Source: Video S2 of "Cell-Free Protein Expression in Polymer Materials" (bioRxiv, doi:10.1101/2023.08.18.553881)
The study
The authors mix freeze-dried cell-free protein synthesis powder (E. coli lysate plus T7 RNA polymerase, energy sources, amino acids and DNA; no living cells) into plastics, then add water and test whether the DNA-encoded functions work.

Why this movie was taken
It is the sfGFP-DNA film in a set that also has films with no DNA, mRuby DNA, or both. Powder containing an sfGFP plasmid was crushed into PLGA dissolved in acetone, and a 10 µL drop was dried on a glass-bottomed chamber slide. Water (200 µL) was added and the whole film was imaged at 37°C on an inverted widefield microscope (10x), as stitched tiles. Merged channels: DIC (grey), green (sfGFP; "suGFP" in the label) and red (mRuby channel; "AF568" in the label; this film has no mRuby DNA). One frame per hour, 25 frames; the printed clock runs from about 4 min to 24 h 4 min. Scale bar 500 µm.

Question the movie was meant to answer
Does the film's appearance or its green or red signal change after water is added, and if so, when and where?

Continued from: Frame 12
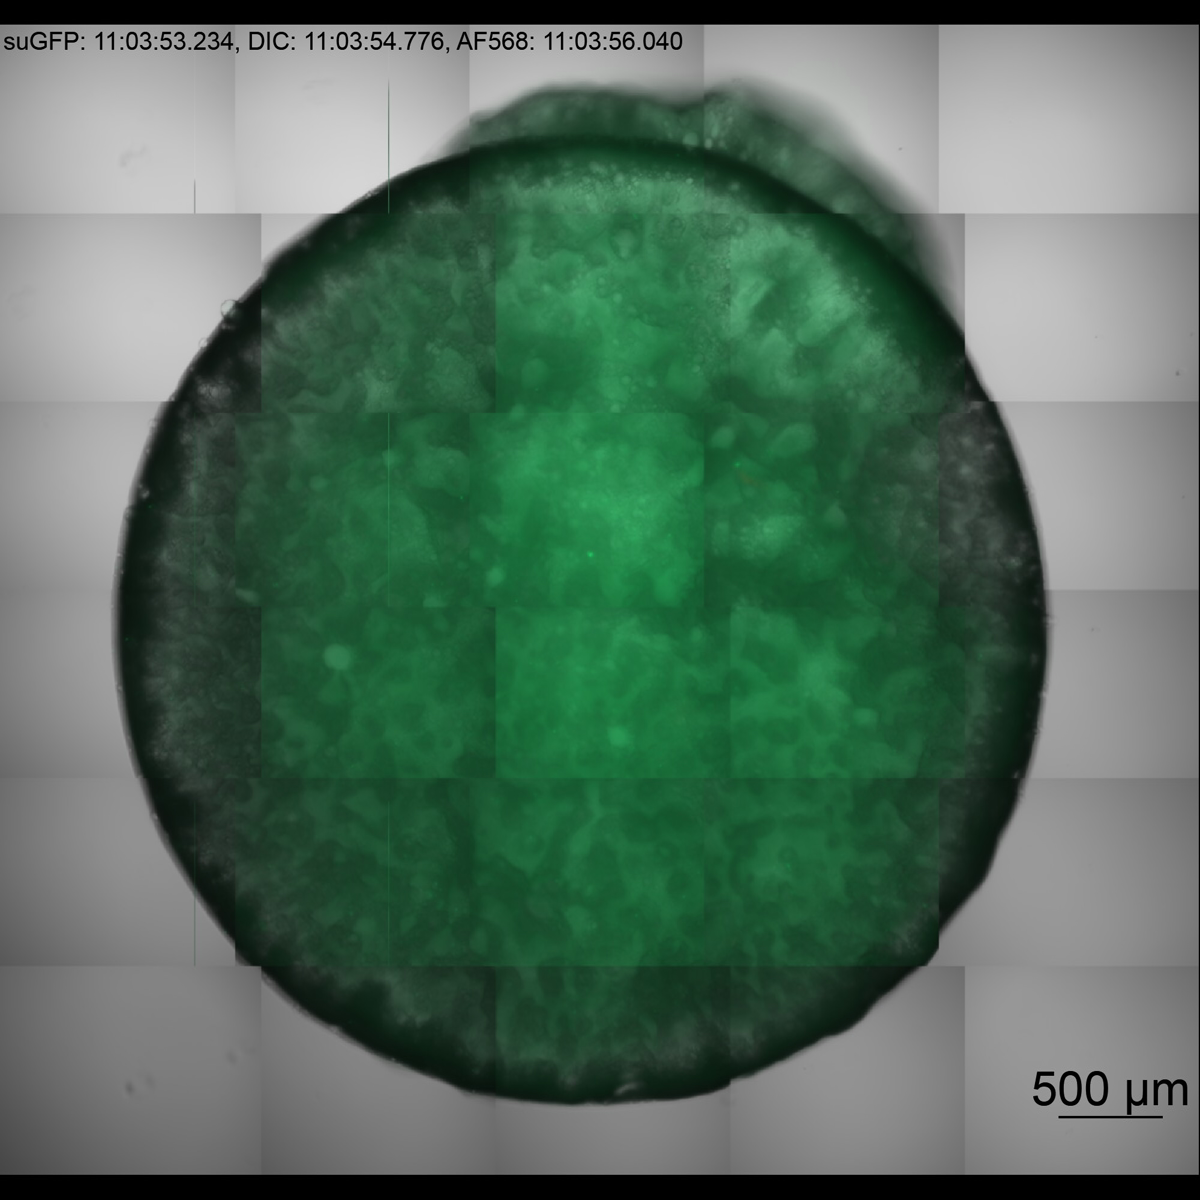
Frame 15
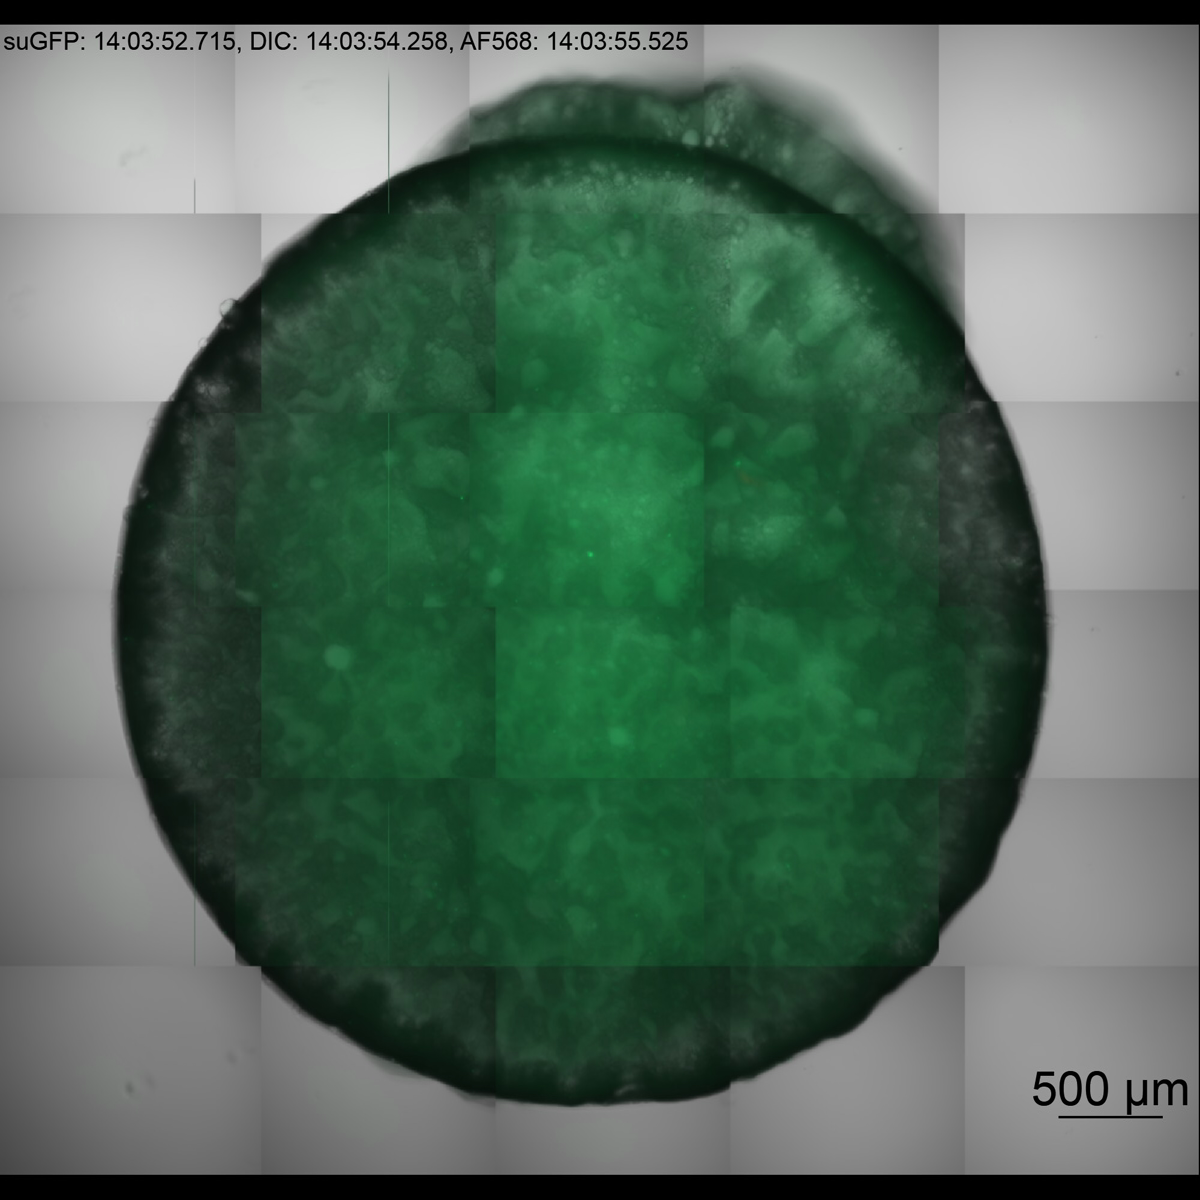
The film is now losing sfGFP signal faster than any remaining synthesis can replace it. The loss has settled at about 3 to 4% per hour, roughly 10% in the centre and somewhat more in the region inside the bulge over three hours, which supports a reaction that has run down rather than paused. A sharp central speck stays bright as its surroundings dim, so a general loss of illumination is unlikely. The plastic itself is still turning more opaque, however, most strongly at the flanks. The flanks lose the least sfGFP signal, so growing opacity alone does not explain the decline.

The pockets keep their pattern while fading, so protein is probably not moving much between them. Slow escape is possible: a barely detectable haze has appeared in the water close to the film since about 13 h, and the film without DNA shows none. Acid is another candidate: lysate metabolism can produce organic acids, PLGA breakdown adds lactic and glycolic acid, and a low pH quenches GFP without destroying it. Bleaching could contribute.

The bulge still creeps outward, by about 50 µm since 11 h, and its rounded pockets have enlarged, so local water uptake probably continues. The rest of the rim edges outward by only a few micrometres, and the mRuby channel still shows little beyond its streak.

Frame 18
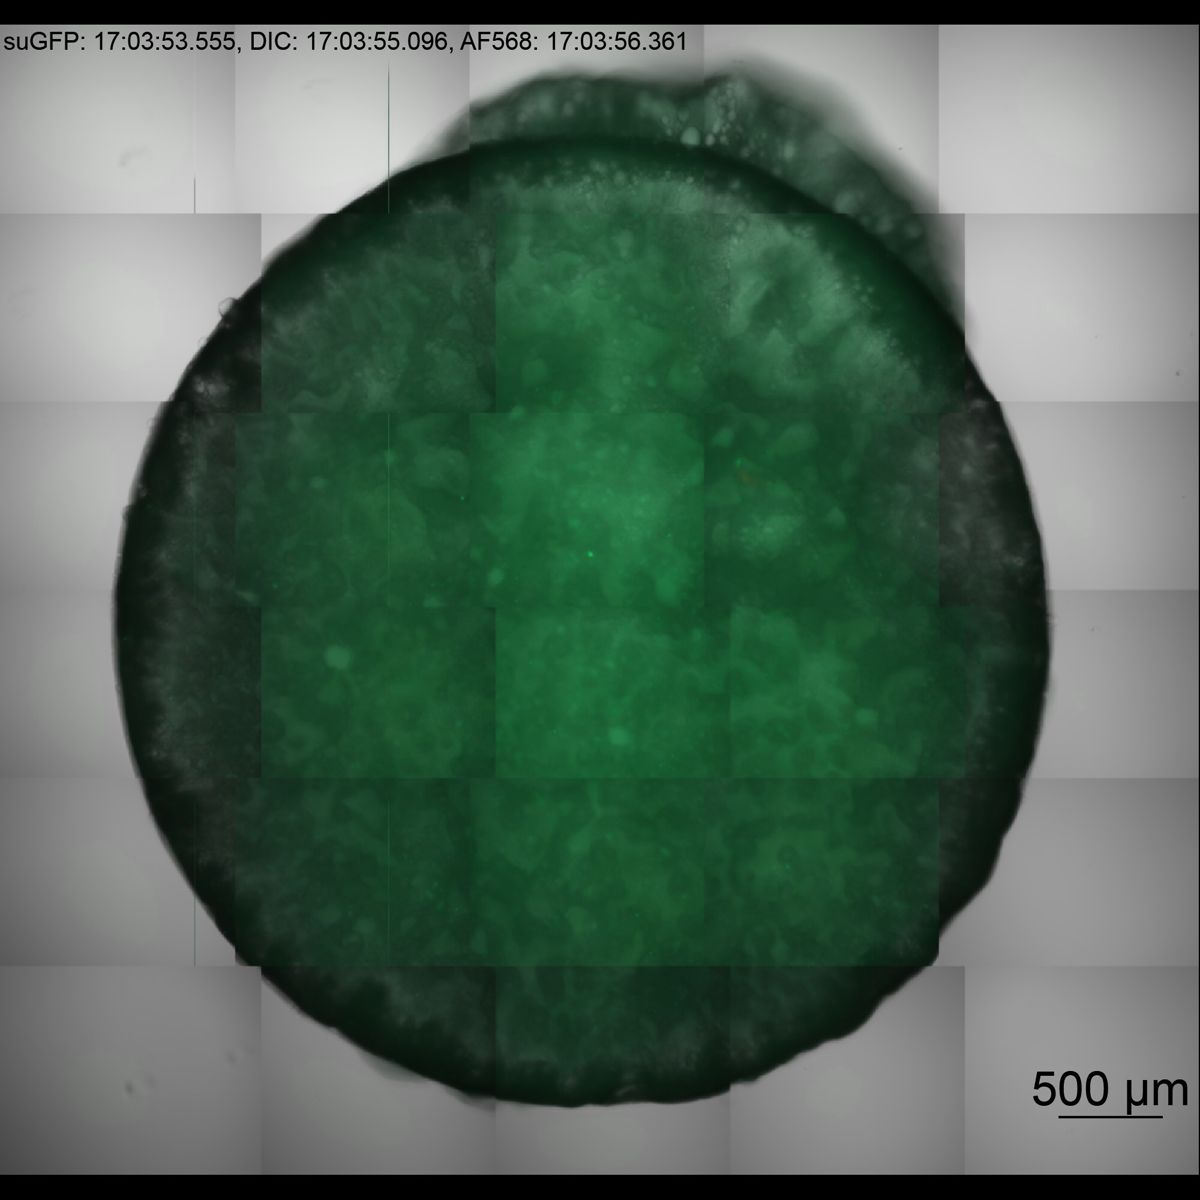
The film keeps slowly losing sfGFP signal, with no sign that synthesis has resumed. The loss still runs at 3 to 4% per hour and is strongest in the region inside the bulge, yet most of the interior still glows well above the weak flanks. That persistence fits a stable, already folded protein outlasting the reaction that made it.

The bright centre does not shrink inward from its margins, as it might if leakage through the rim dominated: the fall-off from centre to rim keeps almost the same shape. Loss spread through the interior fits acid quenching, bleaching or increasing opacity better, though protein could also escape through the film's upper surface. The faint haze in the nearby water has strengthened slightly, so some escape remains likely. Proteolysis is less likely, because sfGFP resists most proteases, but it cannot be excluded.

The bulge's blurred outer margin has crept about another 40 µm, while its rounded pockets have become larger and clearer but drifted far less, so the bulge may be thinning or spreading at its edge. Osmotic swelling, perhaps helped by softening PLGA, is probably still acting there. The main rim also moves outward by about 5 µm, and the film passes still less light. The interior pockets hold their positions and the mRuby-channel streak is unchanged.

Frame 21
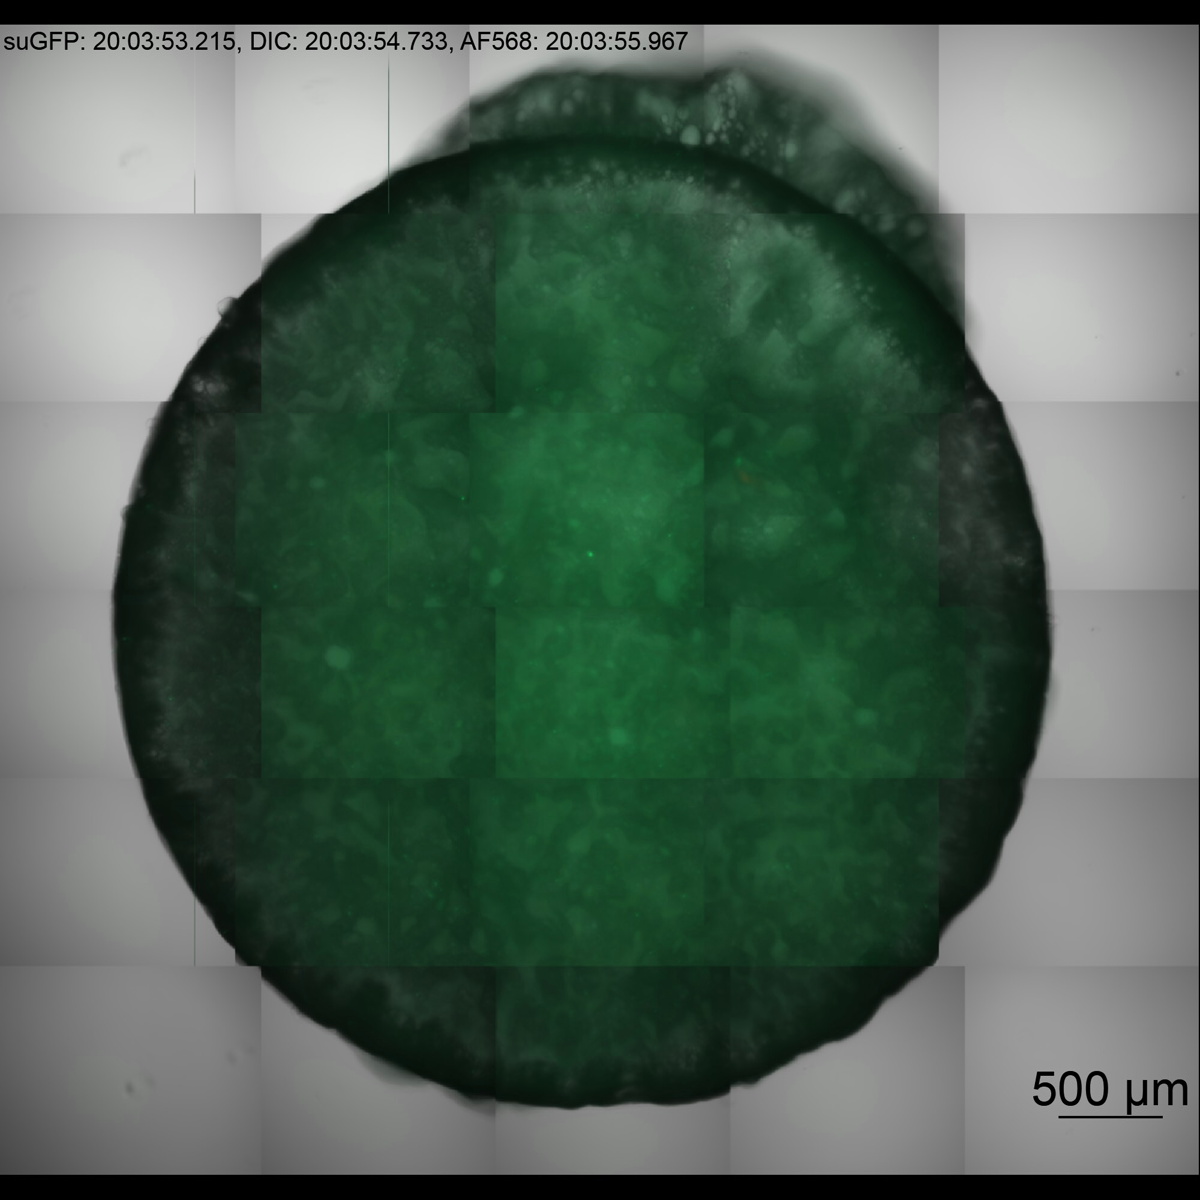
The film is still slowly losing sfGFP signal, and nothing suggests that transcription and translation have restarted. The interior dims by the same 3 to 4% each hour, yet much folded sfGFP evidently remains, since the interior still glows well above the flanks and about three times as brightly as the film without DNA.

Individual pockets hold their shapes and most of their pattern as they fade, so the loss probably acts throughout the film. A steady fractional loss suits bleaching by the hourly exposures, but slow leakage or rising opacity could look the same. If acid is responsible, the lysate's own metabolism is a likelier early source than the polymer, because PLGA hydrolysis usually takes days to weeks, although residual acidic chains could contribute. In one batch system pH fell from about 7.5 to between 6.2 and 6.9, but within the first hour (PMC2716334). Only a pH measurement or fluorescence assay of the water would separate these causes.

The bulge has not stopped: its blurred margin advances another 30 to 50 µm, although the pockets inside it barely move. The main rim has edged outward by about 5 µm on all sides, making 30 to 50 µm since 1 h, consistent with slow softening or swelling. The mRuby channel keeps its streak and is gaining a weak, diffuse haze over the interior. The no-DNA film gains one too, so this is probably background and not mRuby.

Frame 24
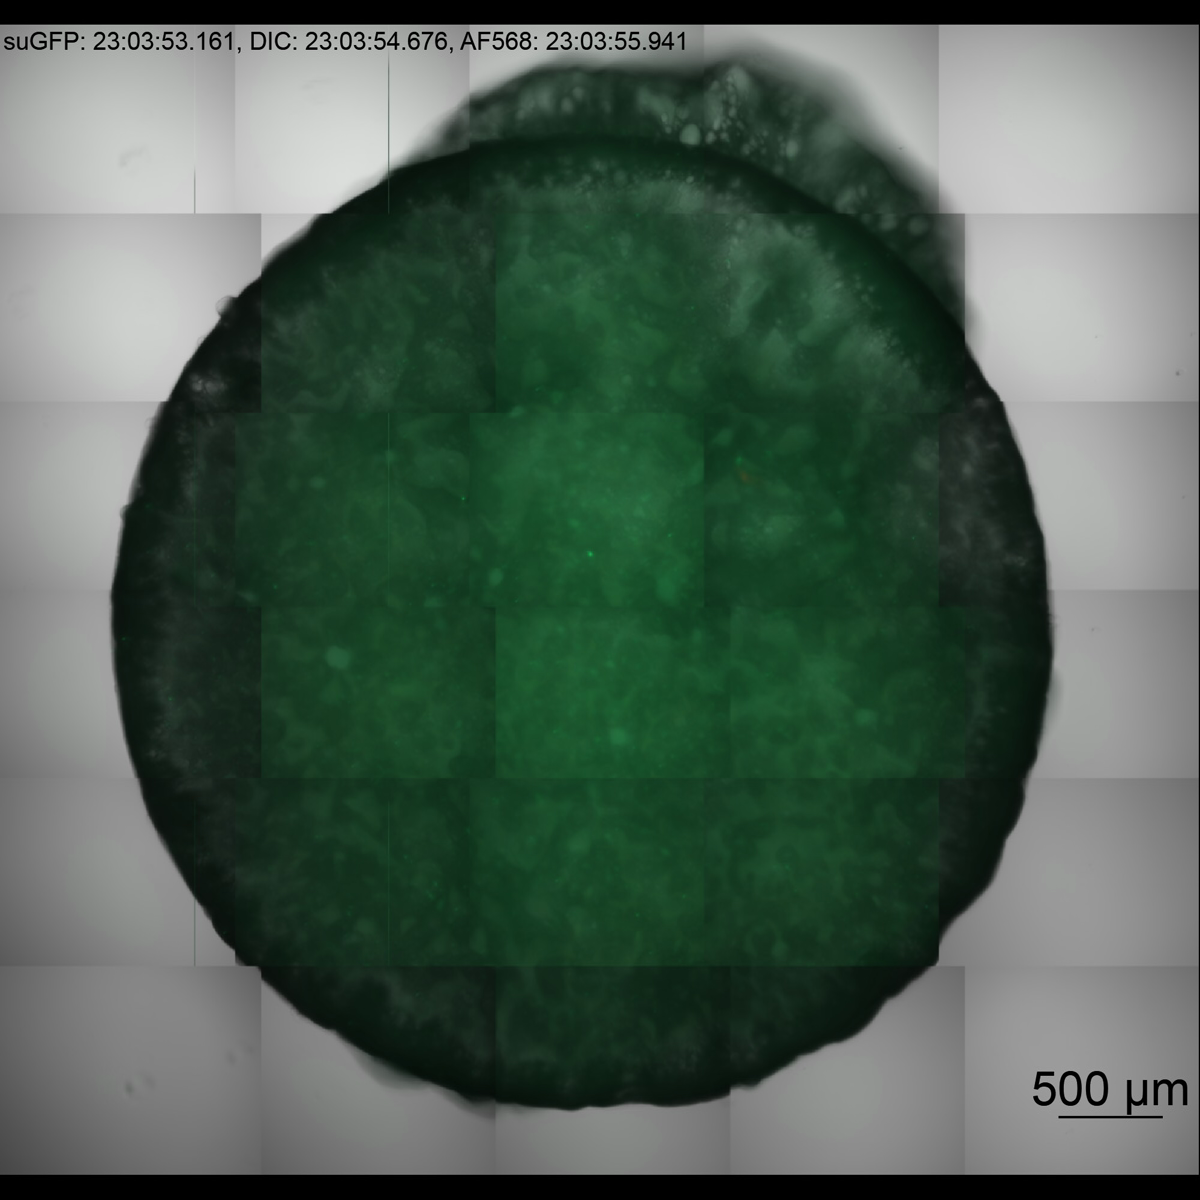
The film keeps losing sfGFP signal at 3 to 4% per hour, and at 23 h nothing suggests that synthesis has resumed. The whole interior dims further, as does the bulge. The pockets largely keep their pattern, again favouring a loss spread through the film. Bleaching, acid quenching, leakage and growing opacity all remain open, and this movie cannot rank them. The sharp central speck persists while the protein around it fades; it was already present before sfGFP appeared, so it is probably an autofluorescent particle.

The bulge's blurred margin still creeps outward, by about 30 to 40 µm in three hours, while the pockets inside it are almost still. The main rim has moved by about 5 µm in the same time and by 35 to 60 µm since 1 h, so the film as a whole is still slowly swelling or relaxing.

Across the day, the plastic reorganised most abruptly within the first hour, then kept darkening steadily: by now the flanks pass less than half the light they did at 1 h. sfGFP rose from about 2 to 9 h, mainly in the interior, and then slowly declined. The mRuby channel shows its original streak plus a weak late haze like that of the film without DNA, so it gives no sign of mRuby, as expected without mRuby DNA.

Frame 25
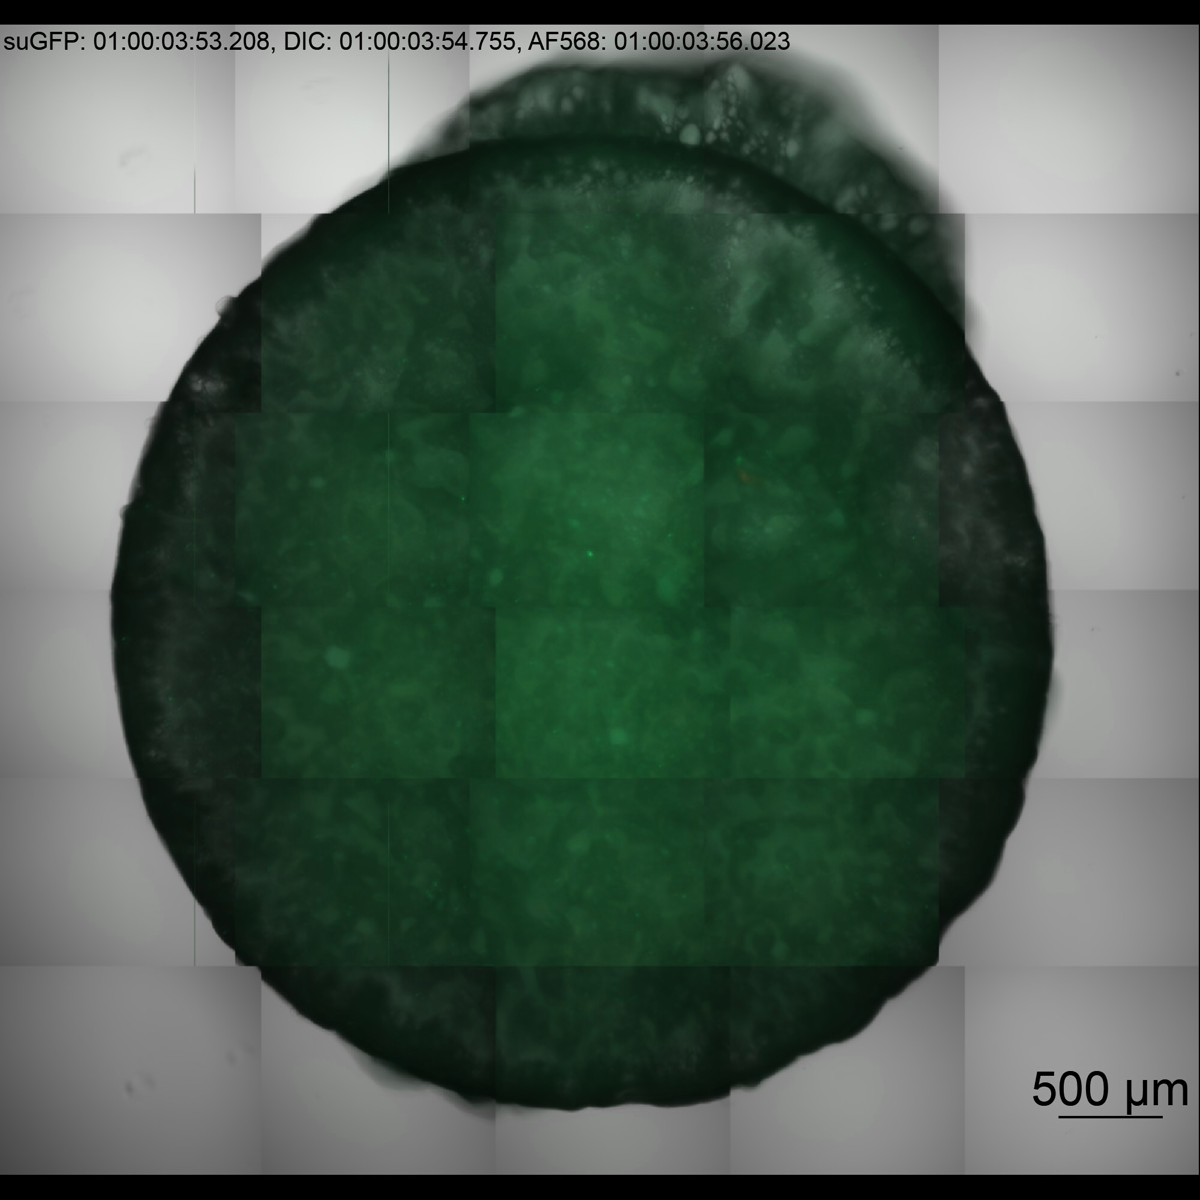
The reaction looks spent at 24 h, but the film has not become static: the interior loses another 3 to 4% of its sfGFP-channel signal in the last hour, the same pace as in the hours before. The interior still glows well above the flanks, and nearly three times as brightly as the film without DNA, so folded sfGFP has long outlasted the translation that made it. The interior pockets hold their places. The rim and the bulge's blurred margin edge outward by only a few micrometres to about 10 µm, as slow swelling continues. The mRuby channel shows its streak and the weak background haze.

The cause of the decline stays open. sfGFP has a pKa of roughly 5.5 to 6, so the pockets would have to become clearly acidic to dim it much, and bleaching, leakage or the increasingly opaque plastic could explain it equally well.

The film's answer is that machinery dried into PLGA very probably restarted on wetting and worked for several hours. The film without DNA supports this: it never shows the steep rise from 2 to 5 h and gains only a weaker, later background, so most of the signal here depends on the plasmid.

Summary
The film holds no living cells, only freeze-dried E. coli lysate, T7 RNA polymerase and sfGFP plasmid in PLGA. Water probably dissolves the powder, letting the polymerase transcribe the gene and ribosomes translate it; sfGFP then folds and needs oxygen to become fluorescent.

At 4 min the film was translucent, bubble-filled and faintly fluorescent, like the film without DNA. By 1 h it had turned cloudy and pocketed, with a thick dark margin, while the background had weakened. sfGFP signal appeared faintly at 2 h, rose most steeply from 3 to 5 h, and peaked at about 8 to 9 h. Net gain then ended, probably because energy ran low or by-products accumulated. From about 12 h the signal fell by 3 to 4% per hour to 24 h, ending at about 60% of its peak.

From about 2 h, part of one edge bulged outward, slowing but not stopping, until its blurred margin lay some 0.4–0.5 mm beyond the original rim. The rest of the rim moved outward by about 40–60 µm. This probably reflects osmotic water uptake and softened polymer.

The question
Yes: the film and its sfGFP-channel signal change. The film reorganises throughout between 4 min and 1 h, then keeps darkening and slowly spreading, most at the bulge. sfGFP signal rises from 2 to about 9 h, as the 3, 4, 5 and 8 h frames show, mainly in the interior and weakly at the flanks. The 11, 20 and 24 h frames show the decline. The mRuby channel shows a fixed streak and weak hazes at the start and late; the no-DNA film has similar hazes, so they are probably background.

The no-DNA film supports the cause: its sfGFP channel stays low while this film rises, and this film is about five times brighter at 4 h. It does gain a weaker background at 8 to 12 h, so part of the late signal here may not be sfGFP. Light blocking, tile brightness steps and the assumption of equal display settings limit finer comparison.

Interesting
1. Several bubbles became sfGFP-positive rounds in the same places by 5 h. Reaction fluid probably filled their cavities, making small reaction chambers (moderately sure). Confocal stacks with a dissolved dye and photobleaching recovery would show whether they are liquid-filled and connected.

2. sfGFP signal falls by a steady fraction each hour while the pockets stay put and the centre-to-rim profile barely changes. Leakage, bleaching, acidity, proteolysis or increasing opacity could explain this; a barely detectable haze in the water from about 13 h hints at some leakage. The flanks darken most but lose least, so opacity is not the whole cause. I am confident of the decline, not its cause. Preloading purified sfGFP, varying exposure, measuring pH and assaying the water and dissolved film would separate these.

3. One edge keeps bulging after protein gain ends, and its rounded pockets enlarge. Osmotic swelling at a weak or powder-rich site seems likely (moderately sure) and would not require translation. Films without powder, with translation blocked, or in water made osmotically stronger would test this; side views would show the bulge's depth.

